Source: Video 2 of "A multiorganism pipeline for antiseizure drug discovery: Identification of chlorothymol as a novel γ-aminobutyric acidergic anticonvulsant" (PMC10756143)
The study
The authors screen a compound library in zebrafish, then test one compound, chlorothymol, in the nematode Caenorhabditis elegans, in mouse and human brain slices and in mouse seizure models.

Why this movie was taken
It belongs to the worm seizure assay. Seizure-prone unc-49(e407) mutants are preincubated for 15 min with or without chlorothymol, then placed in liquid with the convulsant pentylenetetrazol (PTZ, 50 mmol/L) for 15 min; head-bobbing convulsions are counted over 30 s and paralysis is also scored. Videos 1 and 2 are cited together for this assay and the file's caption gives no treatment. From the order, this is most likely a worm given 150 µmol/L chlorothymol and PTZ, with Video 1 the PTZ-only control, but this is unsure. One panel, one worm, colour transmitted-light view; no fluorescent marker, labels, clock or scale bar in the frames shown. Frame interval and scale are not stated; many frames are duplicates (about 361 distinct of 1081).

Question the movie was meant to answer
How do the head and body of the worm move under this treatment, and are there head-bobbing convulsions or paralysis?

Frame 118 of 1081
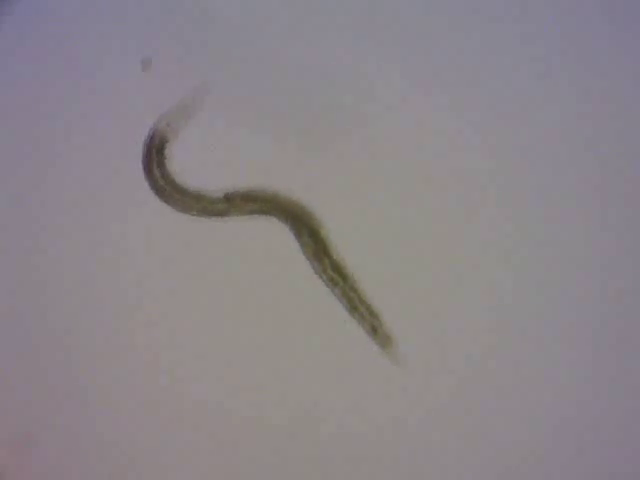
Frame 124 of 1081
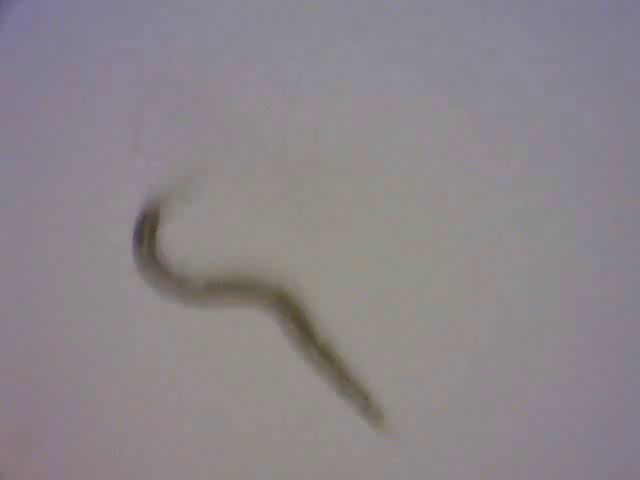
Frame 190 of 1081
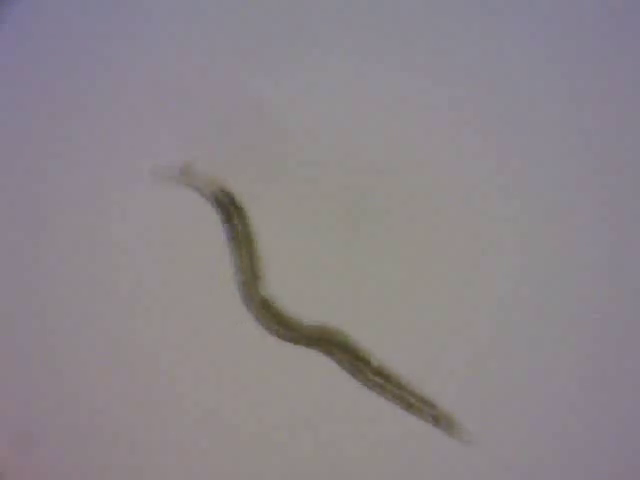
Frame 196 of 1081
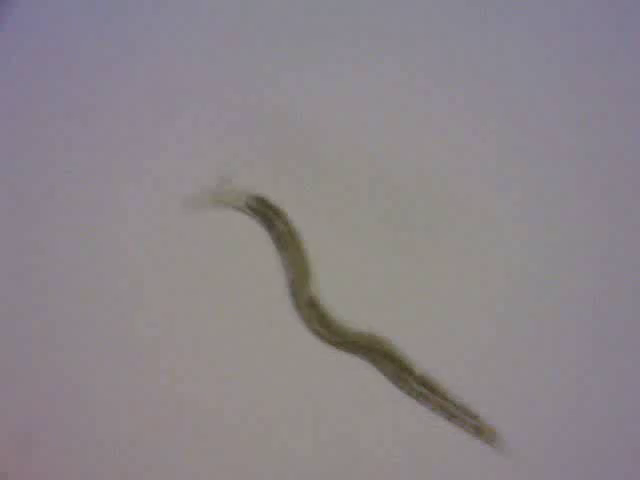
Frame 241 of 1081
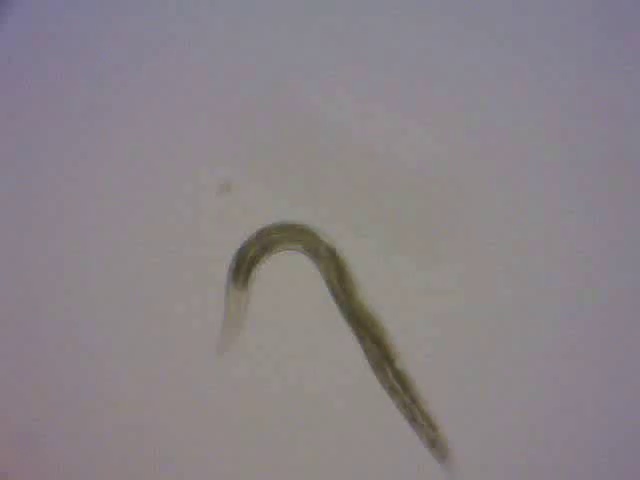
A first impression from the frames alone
The body wave is deep in front but stops at a fixed boundary, leaving a stiff hindbody. Seen: in every cycle the bend forms behind the head, stays deep to about midbody, then stalls or flattens about three-fifths to two-thirds of the way back. The rear third swings as one nearly straight piece (frames 118, 376, 577, 775, 1019). Known: PTZ-treated unc-49 mutants are described as convulsing in front with a paralysed posterior, and undulating worms normally pass bends to the tail. Inference: the animal may be a partial rescue, with the anterior convulsion suppressed while posterior drive remains blocked. That would mean head bobbing and posterior paralysis can be separated. A scorer watching only the head would call this worm fully protected. The mutation, PTZ or the compound could each be the cause.

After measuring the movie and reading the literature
Front swims, rear third stays straight
In one filmed worm, probably a drug-treated seizure-prone mutant, slow swimming bends travel back from the head but fade out by about two-thirds of the body length, leaving a straight rear that the front swings around; the cause is untested.

First, what is missing. No movie shows untreated unc-49 or compound alone, Video 2 carries no treatment label, and no touch test was filmed. The cause of what follows therefore cannot be tested here.

Seen. In 1 worm, bends start at the clear pharyngeal end and travel backwards over about five cycles. Centreline tracking shows bending peaking at 30% of body length and then fading. It falls to 10% of peak by 66-70% of body length in 5 of 5 windows. Behind 75%, the part at the undulation frequency is about 1% of the front. The rear stays straight (chord/arc never below 0.993) while swinging through about 104 degrees. The same code finds strong tail bending in Video 4. The observation is confirmed, except that the wave fades gradually and has no sharp wall.

Other movies. 0 of 3 show it; none repeats the treatment. Video 3 is still throughout. Video 4, cited for wild type, bends to its tail.

Evidence against the interpretation. If PTZ paralysed the rear selectively, the presumed PTZ-only worm in Video 1 should show it. It does not. That rear is bent, relaxes to straight and returns, and changes shape at least as much as its own front, with motion at the tail. I also found only about six small axial head events there, well below the published counts, so its treatment is unsure too.

Evidence for. The group's own assay paper lists a paralysed posterior in the PTZ response of this allele. Residual PTZ paralysis remains my leading reading, at about 0.4. Chlorothymol paralyses worms at twice the dose and may weaken the rear. The mutation alone makes very slow swimmers; a second posterior rhythm was seen only occasionally in that strain under neck inhibition, which is weak evidence against this rival.

Scoring. The paper counts head convulsions and whole-worm paralysis. By its rule of no movement for 30 s, this worm is not paralysed. So a head-based score would miss a straight rear in this animal. That follows from the definitions; whether it matters for other worms is unknown.

Judgement. A clear regional loss of bending in one worm, not reported in the source passages and figures I opened. Posterior paralysis under PTZ is already described (PMC6200019), so this is at most a new case of a known kind. What is left as new is the measured map of bending and the question of whether the rear recovers with the head. Scoring the rear separately in unc-49 worms with vehicle, PTZ, compound and both would settle it.

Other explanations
1. Chlorothymol, alone or with PTZ, weakens the rear: about 0.25. For: at 300 µmol/L it paralyses wild type (77%) and unc-49 is not resistant; Fig 2A shows about 7% paralysed at the 150 µmol/L range and 20% at the top dose, without PTZ; Video 1 fits this better than rival-free PTZ paralysis. Against: Video 3 is still throughout, not regionally.
2. unc-49 mutation alone, slow swimming with a weak tail: about 0.2. For: e407 worms are 'very slow swimmers', and GABA mutants undulate slowly and thrash less. Against, weakly: e407 can show a second, posterior rhythm, but only occasionally, under neck-muscle inhibition, with frequency scored at midbody. That does not show normal tail bending.
3. Individual damage or passive fading of the wave: about 0.13; 1 worm cannot exclude it.
4. Head-tail mix-up, segmentation or duplicate-frame artefact: about 0.02. Against: clear pharyngeal region, good overlays, duplicates removed, Video 4 as positive control.

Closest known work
Nearest: PMC6200019 (opened), same group, allele and assay. Same: PTZ gives a paralysed posterior in unc-49; ethosuximide stops head bobs and movement becomes 'more coordinated'. Left as new: a measured body-position map of bending in 1 bob-free-looking worm, with the rear third straight; the passages read do not say whether the rear recovers under a protective drug.
PMC5780042 (opened): unc-49(e407) very slow swimmers, occasional second rhythm under neck inhibition; no PTZ.
PMC7986531 (opened): GABA mutants including unc-49 swim slowly; no rear block in the passages read; its kymogram figures were not seen.
PMC7443343 (opened): posterior paralysis with anterior convulsions in dyn-1 under PTZ; no rescue drug.
PMC11296113 (opened): unc-49 alleles thrash slowly and convulse in PTZ; rear not scored in the passages read.

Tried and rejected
Shallow hidden tail wave: rejected to about 1% of front amplitude. Tracking blindness in the rear: rejected with Video 4. Head-bob counting in Video 1: only about six small axial events, five of them after frame 400, far below the published PTZ means of 23-29 per 30 s, so Video 1's treatment is not confirmed. That trace was saturated before about frame 345 and after about 910, when the head left the sampled line. Body-length and head-length traces were too noisy to score bobs in either movie, so absence of bobs in the main worm rests on viewing and smooth curvature, not a count. Video 3 was viewed, not tracked (the run timed out). Net swimming not measured because the field jumps. No frequency in hertz claimed; in file frames the main period is about 215 against about 23 in Video 4 (weak peak, 4-10% of variance), if frame rates match.

